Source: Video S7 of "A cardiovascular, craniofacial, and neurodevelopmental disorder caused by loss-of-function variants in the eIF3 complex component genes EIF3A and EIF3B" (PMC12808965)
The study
The authors describe people carrying variants in EIF3A or EIF3B, which encode core subunits of the translation initiation complex eIF3. They also use CRISPR-Cas9 to mutate the orthologous zebrafish genes eif3s10 and eif3ba, and examine the embryos' development.

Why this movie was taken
It is one of three example heart recordings from different homozygous eif3s10 mutants at 3 days post-fertilization, to be set beside a wild-type sibling. Embryos were PTU-treated to block pigment. The heart fluorescence is probably the Tg(myl7:EGFP) reporter, though the caption does not say so. It is displayed as a false-colour intensity map (dark purple low, yellow high). PyHeart4Fish software adds the boxes, names and areas: ventricle cyan, atrium red; the areas are its per-frame estimates. Single panel; recorded at 25 frames per second (40 ms exposure); printed clock 0.04 to 19.96 s. Scale bar 50 µm.

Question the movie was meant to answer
What do the shape and beating of the two heart chambers look like in an embryo lacking eif3s10?

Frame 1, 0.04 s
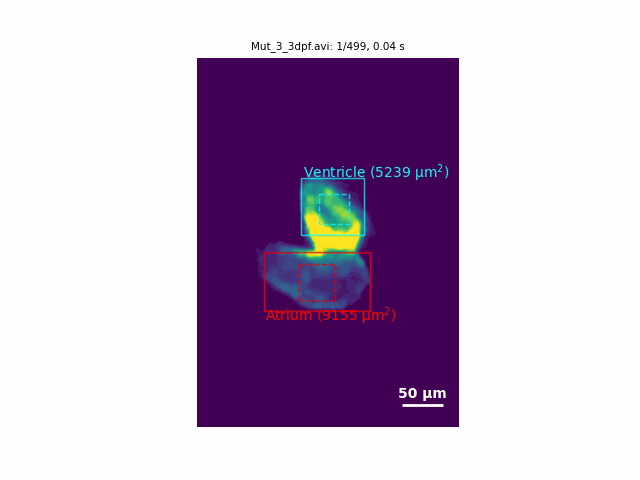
The zebrafish heart at 3 days is a two-chambered pump. Pacemaker cells at the venous inlet start each beat, the thin-walled atrium contracts, conduction slows at the atrioventricular canal, and the thicker ventricle then ejects blood into the outflow tract. Normally looping has by now brought the chambers roughly side by side. This mutant lacks functional eif3s10, whose product, a core eIF3 subunit, helps load ribosomes onto mRNA. The recording asks whether a heart built with impaired translation initiation still has the right shape and beat; maternal mRNA or protein may have supported early development.

In this frame the myocardium has formed two distinct chambers joined at a constriction, but the heart is small. The printed estimates, 9155 µm² for the atrium and 5239 µm² for the ventricle, follow the width and height of the drawn boxes. In a wild-type embryo from the same set they run from about 11,000 to 17,500 and from 8,900 to 17,000 µm². The atrium is therefore broad beside its own ventricle rather than distended. The reporter, probably myl7-driven EGFP, is faint in the thin atrial wall and strongest at the ventricular base beside the canal; the wild-type heart shows the same contrast and also lies nearly end to end in this view, so neither feature proves a defect or failed looping. One frame cannot establish the beat phase, and blood is unlabelled.

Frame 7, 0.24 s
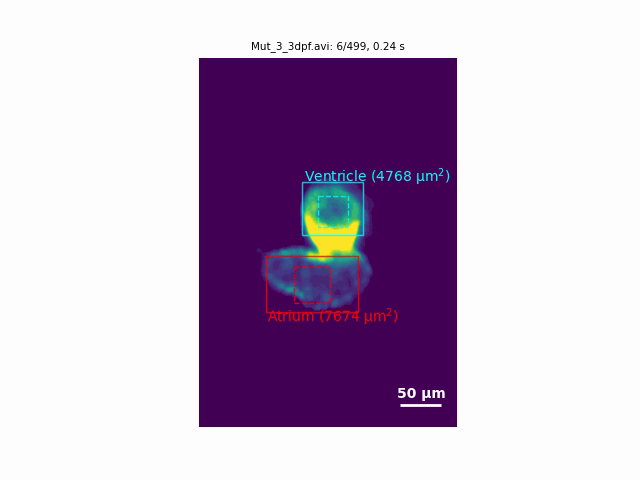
The atrium is probably finishing its contraction and the ventricle passing from filling into its own beat. The atrium changes from a tilted, tapered sac to a smooth oval by 0.16 to 0.20 s. Its whole outline shrinks by about 8% and it shortens end to end from roughly 145 to 138 µm, as expected if tensed muscle pulls a thin wall smooth. By 0.24 s it is lengthening again.

The ventricle is elongated at first, with a bright oblique streak of myocardium across its middle. Between 0.12 and 0.20 s it becomes a ring of muscle around a dim centre, probably an open lumen. Its own outline does not shrink during this change and is largest at about 0.20 s, when the atrium is smallest, which fits blood being pushed through the canal. It is smaller at 0.24 s, perhaps as its sarcomeres begin to shorten. The printed fall from 5239 to 4768 µm² mostly reflects a box that fits a tilted chamber loosely and an upright one tightly. Blood is unlabelled, so the transfer is inferred.

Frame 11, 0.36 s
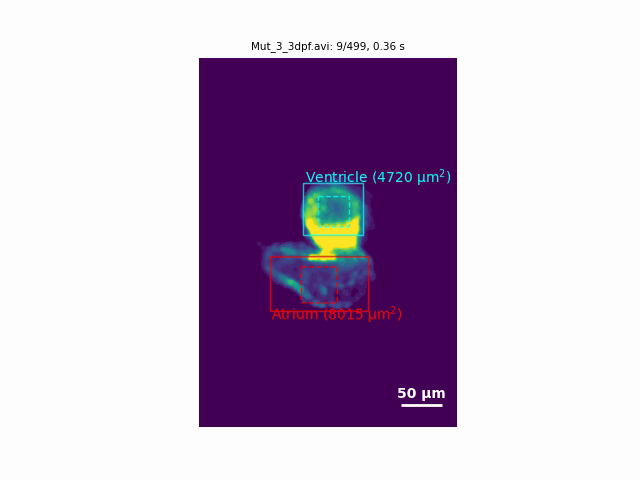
The ventricle is probably contracting while the atrium relaxes. The ventricular muscle holds its ring form, and its outline, about 5% smaller than at 0.20 s, stays at that size through 0.36 s, as expected of cardiomyocytes held under tension by raised calcium. The change is small, so any ejection is weak, and unlabelled blood means it cannot be confirmed.

The atrium lengthens again from about 138 to 146 µm, and its outline recovers part of the area it had lost. Its wall on the side away from the ventricle straightens and falls inward at one flank while the opposite lobe stays rounded; most of this happens by 0.32 s. That flank brightens and the rest of the wall turns mottled, which fits slack muscle folding edge-on in an underfilled sac. Local shortening could also draw the flank in, but the chamber as a whole is not getting smaller. At the canal, the bright muscle goes from a broad junction to a narrow neck, perhaps closing behind the atrial beat, perhaps simply as the chambers shift.

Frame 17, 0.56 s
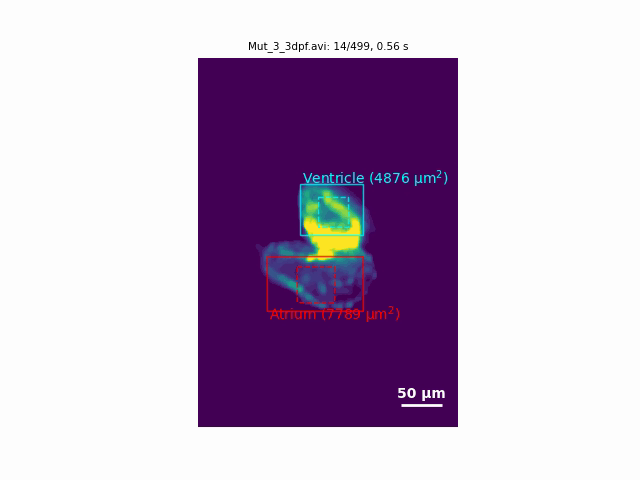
The ventricle probably ends its contraction and relaxes. Its muscle keeps the ring shape until about 0.44 s, having held it for roughly a third of a second, starts to distort at 0.48 s, and by 0.52 to 0.56 s one side wall has become a bright oblique band leaning across the formerly dim centre. Calcium has probably been cleared from the cardiomyocytes, so the wall loses tension and, with little blood inside to hold it open, folds. A late squeeze drawing the walls together would look similar in one flat view.

The printed ventricular area rises from 4583 to 4876 µm², but the chamber's own outline does not grow, so this is the box widening around a more tilted shape and not refilling. The band resembles the streak at 0.04 s, suggesting a return to a similar beat phase, though one cycle is too little to state a rate.

The atrium hardly changes: its flank stays drawn in and its wall mottled, with no sign of a second contraction. Its estimates waver with the box.

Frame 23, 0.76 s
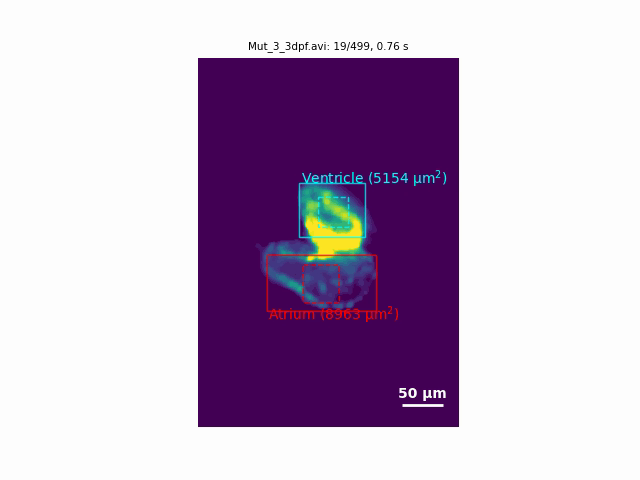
The ventricle is resting between beats, with little refilling. After the quick shape change ending around 0.56 s, its wall makes only small movements: the oblique band of myocardium stays in place and the dim centre beside it persists. The printed area climbs almost steadily from 4876 to 5154 µm², but the chamber's own outline gains at most about 4%, within its frame-to-frame scatter. The box is mostly following the tilt of the folded chamber. Relaxed cardiomyocytes with calcium cleared would allow blood in, so the lack of clear growth suggests that little blood is returning, or that the ventricle fills only when the atrium pushes.

The atrium also rests. Its outline is nearly unchanged, its outer flank stays drawn in and its wall stays mottled, as in a slack, underfilled sac. The jumps between about 7,800 and 9,000 µm² come from the box alternately missing and including one lobe. Twisting of the ventricle could hide a small volume change in this single view.

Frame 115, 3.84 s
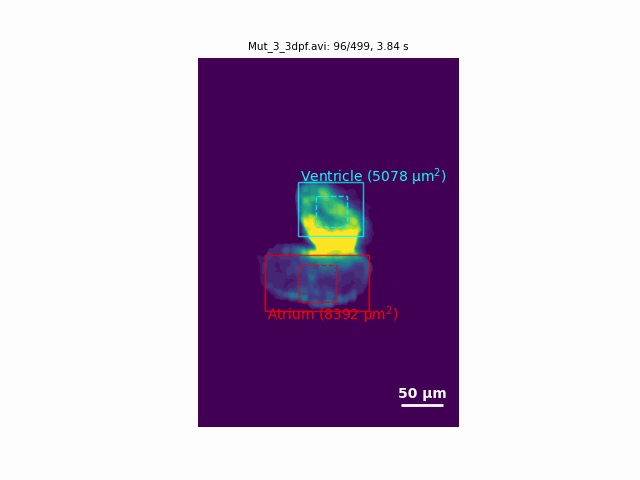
The heart beats repeatedly, and both chambers return to the same shapes seen in the first second, but the beats are not evenly spaced. The ventricle forms its ring at about 0.98, 1.69, 2.35 and 3.12 s, so successive intervals vary from about 0.66 to 0.83 s, or roughly 72 to 91 beats per minute. No beat is missed. The pacemaker therefore probably fires at variable intervals.

In the last full cycle the atrium rounds out by 3.08 s and is shortest and smallest at 3.16 to 3.20 s, when the ventricular ring appears. Its outer flank then falls inward by 3.32 s and stays in through 3.68 s, and by 3.84 s it is rounding again. Because the atrium is smallest when round, and the rounding starts roughly 0.1 s before the ventricle responds, the rounding is probably the atrial contraction and the gap the conduction delay at the canal. The drawn-in flank would be the slack wall between contractions. The ventricle goes from ring to oblique band at 3.48 to 3.52 s, when it probably relaxes. The canal muscle is broad during the atrial beat and narrow afterwards.

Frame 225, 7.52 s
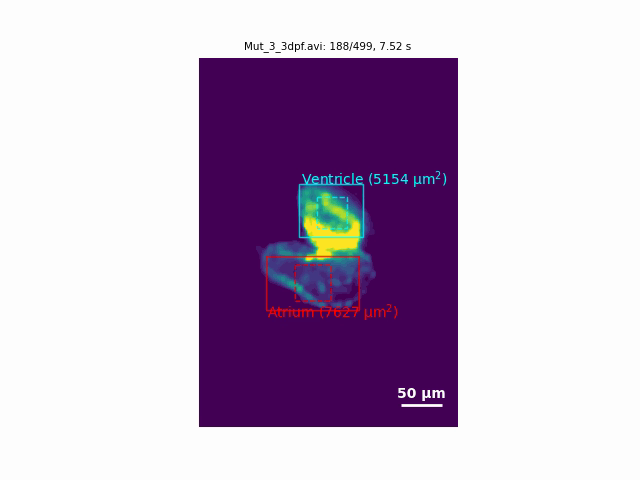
The heart keeps the same coordinated beat, with no dropped beat and no gross remodelling. The ventricular ring returns at about 3.88, 4.62, 5.41, 6.12 and 6.94 s, a mean of 0.77 s or 78 beats per minute, but single intervals range from 0.71 to 0.82 s, so the pacemaker is still uneven. A wild-type embryo from the same set beats at about 144 per minute, so this heart is slow.

The atrium is rounded only from about 6.84 to 7.04 s. It is shortest, near 137 µm against about 147 µm at rest, at 7.00 s, just as the ventricular ring appears, which fits a brief atrial contraction followed after canal delay by the ventricle. Its outer flank then falls in by 7.12 to 7.16 s and stays in through 7.52 s, over half the cycle, as expected of a slack atrium that refills slowly. The ventricle holds its ring until about 7.30 s and relaxes into the oblique band by 7.36 s. The printed rise from roughly 4600 to 5150 µm² is not matched by its own outline, so passive refilling is slight.

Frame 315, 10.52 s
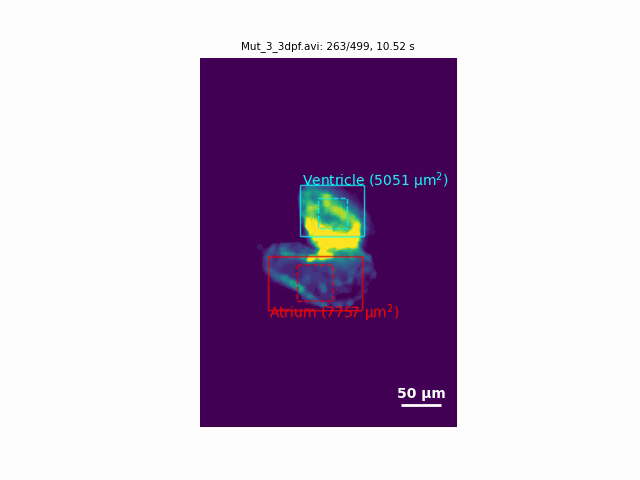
The mutant heart keeps its chamber shapes, reporter pattern and one-to-one coupling. The pose at 9.76 s roughly returns at 10.52 s, about 79 beats per minute, and the intervals in this stretch stay within about 0.72 to 0.79 s.

In this cycle the atrium moves first. Its flank starts outward at about 9.80 to 9.84 s and it is rounded by 9.88 s while the ventricle still shows its oblique band; the ventricle becomes a ring by 10.00 s. The atrium is shortest, about 135 µm, and its outline has dropped by about 8% from 9.92 s at that same moment, when the ventricle is at its largest. The rounding is therefore probably the atrial contraction, with tensed muscle pulling the wall smooth, and the ventricle answers roughly 0.15 s later, a plausible conduction delay. The flank falls in by about 10.12 s as the atrium goes slack, and the ventricle keeps its ring, probably its systole, until it relaxes into the band from 10.32 s. Blood is unlabelled, so ejection is inferred from the two outlines.

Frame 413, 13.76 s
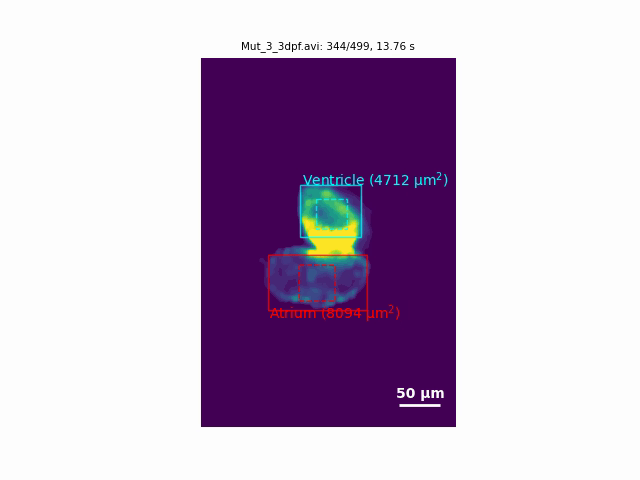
The mutant heart keeps beating one-to-one with the same chamber arrangement and no dropped beat. Ring onsets at 13.05 and 13.77 s are about 0.72 s apart, or 83 beats per minute, but the earlier intervals in this stretch, from 10.77 s, are near 0.8 s, so the pacemaker interval keeps changing.

The order of events again favours rounding as the atrial contraction. In the preceding cycle the atrium is shortest, about 135 µm, and near its smallest at 13.08 to 13.12 s, when the ventricle is largest. The flank then falls in between 13.12 and 13.24 s while the ventricle stays a compact ring until about 13.36 s, and the band is back by 13.44 s. If the flank movement were the atrial ejection, the ventricle should enlarge with it; instead its outline shrinks. By 13.64 s the atrium is rounding and shortening again, and at 13.76 s the ventricle starts to lose its oblique band, as expected after conduction through the canal. The ring lasts much the same time in each beat, so the variation lies mostly in the resting interval.

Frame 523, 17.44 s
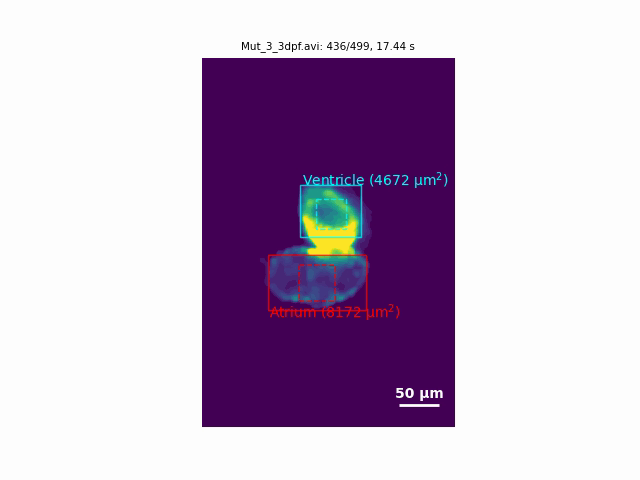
The mutant heart holds the same state: a faint atrium, a compact ventricle with reporter concentrated at its base, and one ventricular shape change per atrial one. The pose at 13.76 s returns at 16.72 s after four beats, a mean of 0.74 s or 81 per minute, but these beats are uneven, at about 0.68, 0.80, 0.79 and 0.69 s.

The atrium is shortest and smallest at 16.76 to 16.80 s, as the ventricular ring forms. Its flank then falls in within about 0.12 s, when atrial muscle probably loses its tension. The ventricle keeps its ring until about 17.04 s, relaxes into the oblique band by 17.12 s, and rests. The atrium starts to round at about 17.28 s and is smooth and short by 17.44 s, when the ventricle begins its next ring; the ventricle's own outline increases slightly over that time. The printed drop from 4999 to 4672 µm² is the box tightening as the chamber turns upright, so it does not show ejection while the atrium is round. The lag from atrium to ventricle is about 0.15 s.

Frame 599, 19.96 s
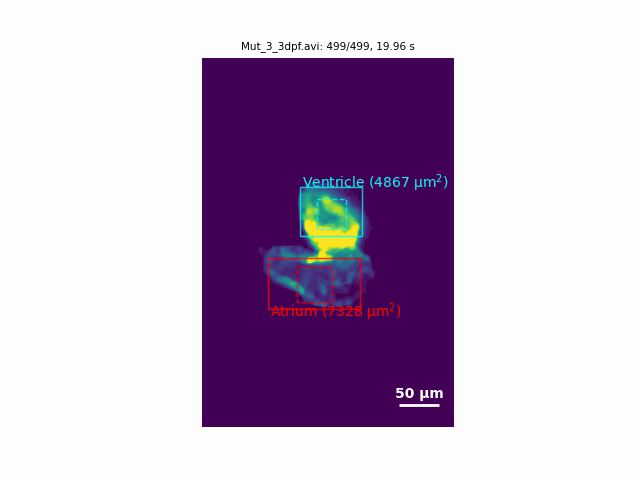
The mutant heart ends beating one-to-one with no dropped beat, slightly faster than at first: the last intervals are about 0.74, 0.68 and 0.69 s, or roughly 85 per minute. The 19.24 s pose largely returns by 19.96 s.

The atrium rounds from about 19.40 s and is shortest and smallest at 19.56 to 19.60 s, about 10% below its outline at 19.48 s, which fits contraction rather than filling. The ventricle is largest at 19.52 to 19.56 s, forms its ring by 19.60 s and then shrinks by about 8% by 19.72 s as it contracts, while the atrial flank falls slack. The band re-forms by 19.92 s without regrowth, so the printed rise to 4867 µm² is not refilling. The atrium-to-ventricle delay is ordinary, about 0.15 s.

Both chambers change little per beat, so pumping is probably weak; in the wild-type embryo the printed areas fall by 37% in the atrium and nearly half in the ventricle. Since the start, the atrial outline at matched phases has also shrunk by more than a tenth and the ventricle has moved toward the canal, which could be reduced filling, tilt or slow dimming.

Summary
The zebrafish heart pumps when pacemaker cells at the inlet excite first the atrium, then, after a delay at the canal, the ventricle. This eif3s10 mutant keeps that order in every beat. There are 27 ventricular ring onsets in 20 s without a dropped beat, on average 0.75 s apart or about 80 per minute, but single intervals vary from 0.66 to 0.83 s.

In each cycle the slack atrium first rounds up and shortens by roughly a tenth, probably its contraction. About 0.13 s later the ventricle changes from an oblique-band pose to a ring. At that moment the atrium is smallest and the ventricle largest, as in the wild-type and a sibling mutant heart. The ring, probably ventricular systole, lasts 0.36 s in almost every beat; the ventricle shrinks, the atrial flank falls slack, and the ventricle then relaxes into the folded band. It stays there, hardly refilling, until the atrium contracts again. The phases are inferred from muscle shape and outlines, because blood and calcium are unlabelled.

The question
The movie answers it well for the beat, less well for shape. The mutant forms two chambers joined at a canal, but they are small: the whole heart outline is about half that of the wild-type embryo in the same set. The faint atrium, bright ventricular base and end-to-end arrangement also occur in that wild-type heart, so they do not show failed looping here. The mutant beats at about 80 per minute against 144, with interval variation of about 6% against 1%. Each chamber's projected area changes by only about 6–17%, depending on where the canal boundary is drawn, against printed changes of 37% (atrium) and nearly 50% (ventricle) in the wild type, so pumping is probably weak. The printed areas follow the boxes and do not give the mutant's ejection. The two sibling mutants also beat slowly (about 75 and 67 per minute) but are larger, so size varies among mutants. One wild-type embryo and three mutants support a link to eif3s10 loss without proving that the defect arises in heart muscle.

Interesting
1. The beat is irregular in a particular way. The ventricular ring hardly varies (0.36 s, spread 0.01 s), while the resting band lasts from 0.30 to 0.46 s. The pacemaker interval probably varies while the ventricular active period is fixed. Confidence is high for the timing, moderate for the cause. Calcium or voltage imaging at the inlet would test it.

2. The canal muscle alternates between a broad junction during the atrial beat (3.84 s) and a narrow neck once the ventricle is in its ring and through its rest (0.56, 19.96 s). It may constrict and limit backflow; in other zebrafish embryos there is considerable regurgitation before valves form (PMC2773122). It may also simply rotate. Confidence is high for the rhythm, low for constriction. Red-cell tracking would test it.

3. The heart outline shrinks slowly while beating, by about 9% over 20 s. Most of this is in the atrium, about 14%, while the ventricle itself shortens little and moves toward the canal. Reduced filling could cause it, as could tilting, sinking or dimming at the faint edge. The shift is fairly certain, its cause is not. Longer light-sheet volumes with labelled blood would separate them.

